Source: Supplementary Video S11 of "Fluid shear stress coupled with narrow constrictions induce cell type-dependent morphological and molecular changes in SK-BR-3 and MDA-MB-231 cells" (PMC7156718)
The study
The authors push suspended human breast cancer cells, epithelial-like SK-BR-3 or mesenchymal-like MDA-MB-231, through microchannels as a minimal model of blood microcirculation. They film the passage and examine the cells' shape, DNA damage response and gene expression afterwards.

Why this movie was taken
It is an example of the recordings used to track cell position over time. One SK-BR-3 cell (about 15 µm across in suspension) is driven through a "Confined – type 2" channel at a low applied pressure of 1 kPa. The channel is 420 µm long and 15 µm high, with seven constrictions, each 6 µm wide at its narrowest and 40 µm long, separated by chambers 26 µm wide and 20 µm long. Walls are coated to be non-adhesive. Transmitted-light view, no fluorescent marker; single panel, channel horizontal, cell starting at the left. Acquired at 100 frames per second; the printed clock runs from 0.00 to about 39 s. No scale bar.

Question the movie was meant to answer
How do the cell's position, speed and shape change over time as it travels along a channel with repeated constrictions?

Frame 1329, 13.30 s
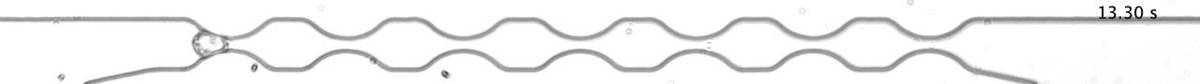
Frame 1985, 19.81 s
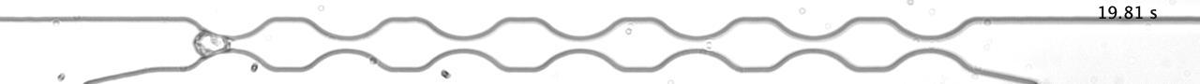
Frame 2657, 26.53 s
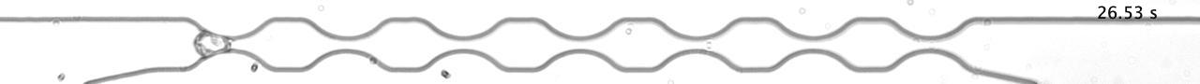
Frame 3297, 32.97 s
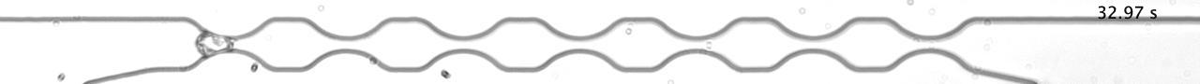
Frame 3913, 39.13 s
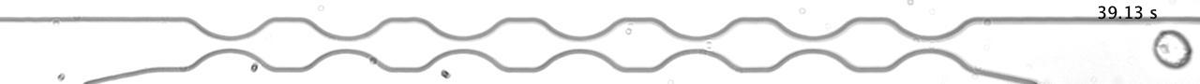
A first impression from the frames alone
The final 'rounding' could be a flattened cell turning its broad face to the camera. Notes: the outline goes from about 22 by 12 µm in the chambers to 21 by 15 and then 21 by 18 µm within 0.07 s in the outlet, widening with almost no shortening. In-plane elastic rounding at constant area should shorten the long axis. The throats squeeze from the sides only, while the channel is 15 µm high, so the cell should become a slab that is thinner sideways than in depth. Inference: a roll of that slab about its long axis would widen the outline without any recovery. Treating the cell as an ellipsoid, a volume like that of 22 by 12 by 15 µm would leave a 21 by 18 µm outline about 10-11 µm thick, so no swelling is needed. A thinner optical path could also explain the larger area and the clearer, less granular interior. This would reverse the reading from fast elastic recovery to retained deformation.

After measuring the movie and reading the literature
Cell leaves channel probably flattened and turned, not rounded
In one filmed cancer cell that squeezed through seven narrow gaps, the final round-looking outline is about 40% larger in area than before entry, which fits a still-flattened cell turning its broad side to the camera better than a cell that has sprung back to a ball, although its thickness was never measured.

Two tests this claim needs could not be run: no view shows thickness, and frames 70 ms apart do not allow granules to be followed. The one visible marker roughly keeps its place, which by hand estimate fits a roll or an in-plane widening.

A cell squeezed by gaps that close only from the sides should become a slab, thin across the channel and tall in depth. Does the round outline at the end mean that it sprang back, or that the slab turned?

The observation holds, in one cell. In five of five decoded chamber frames it measures about 22-23 by 12 µm. In the outlet it is 22.4 by 15.8 µm at 39.06 s and 22.2 by 19.3 µm at 39.13 s. Width grows by 62% without shortening. The final outline is 37-43% larger in area than before entry, by mid-rim or outer edge. Recovery to the original ball would not exceed the starting outline; a ball this size would need 1.6-1.7 times the volume. At conserved volume the cell must be about 10-12 µm thick, close to its narrow width in the chambers (inference).

The paper's Fig. 2a, a montage of this cell, adds a frame missing from the decoded set: broad and clear in chamber 1 at 38.02 s. The decoded frame at 38.01 s is narrow, and the cell is narrow again in chamber 2 at 38.19-38.22 s. Permanent swelling, or recovery that works in chamber 1 but not later, explains this poorly. Turning explains it simply. At 39.06 s the width and lopsided rim suit a tilted slab.

Against: the final short axis, 16.0-18.4 µm, exceeds the 15 µm channel height, so a rigid roll alone is not enough; some relaxation, swelling or edge blur must add 1-3 µm. A broad view follows only 2 of 7 throats. The 38.02 s image and its time stamp come from the figure alone. The clear interior is no evidence of thinning, since the cell was equally clear before entry. None of the other four movies shows an outlet, and my outlines for two of them were unusable.

The paper argues for long-lived deformation and prints these images, but draws the exiting cell as round, and I found no mention of a turn in the passages read. A simulated neutrophil also stays deformed after such a throat, and red-cell work treats rotation as something to prevent. This is a probable new case of a known kind: retained shape is well supported here, the turn is inferred.

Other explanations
1. Fast elastic rounding to a sphere: about 0.08. For: the marker keeping its place; width above 15 µm. Against: no shortening, and the final outline is larger than at entry; it would need recovery in about 10-20 ms in chamber 1 but none visible in chamber 2 between 38.19 and 38.22 s.
2. Swelling or membrane damage, a real 1.6-1.7x volume gain: about 0.10. For: larger area; short axis beyond 15 µm; clear interior. Against: the broad, clear outline in chamber 1 is followed by narrow, granular outlines of ordinary area in chambers 2-6.
3. Focus or edge-threshold artefact: about 0.04. The area ratio holds for mid-ring and outer edge and the direction for three thresholds. Focus might add about 1 µm but not 6-7 µm on one axis only.
4. Flow or floor/ceiling pressing the cell thin in depth at the outlet: about 0.03. Does not by itself explain the return to narrow in chamber 2.

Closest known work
Nearest: PMC7156718 (source; opened): same cell; retained deformation in general, and prints the broad and narrow views. Left as new: only the reading that these are two views of one flattened cell, with the area argument.
- PMC3603890 (opened, passages): simulated neutrophil in a rectangular side-constricted channel; three-dimensional deformation, cell 'still deformed even after it was released from the throat'. Same geometry and retained shape; no roll or change of outline in the passages read.
- PMC7303906 (opened, passages): red cells leaving a toothed constriction; repeated constrictions are said to centre cells and prevent rotation. Same concern, different cell, opposite outcome.
- PMC10786721 (opened, passages): breast cancer cells in constrictions with a model; my word search found only model equations and references.
- PMC10366299, PMC12055957, PMC6255798, PMC9076943: search results only, not opened.

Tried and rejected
- Frames between the decoded ones: requests for 3908-3912 returned 3907 or 3914, so frame-by-frame granule tracking was impossible.
- Brightness as a thickness measure: rejected, 60-65% of pixels are saturated at 255.
- Clear interior as a sign of thinning: rejected; core s.d. 15.6 at 3914 but 14.1 at frame 1, against 24-37 in chambers.
- Single-marker test of rolling: by-hand estimate, indecisive, nominally against.
- Throat-frame segmentation failed where cell and wall merge; not used.
- S12b and S12c outline areas: halo-dominated masks; not used.

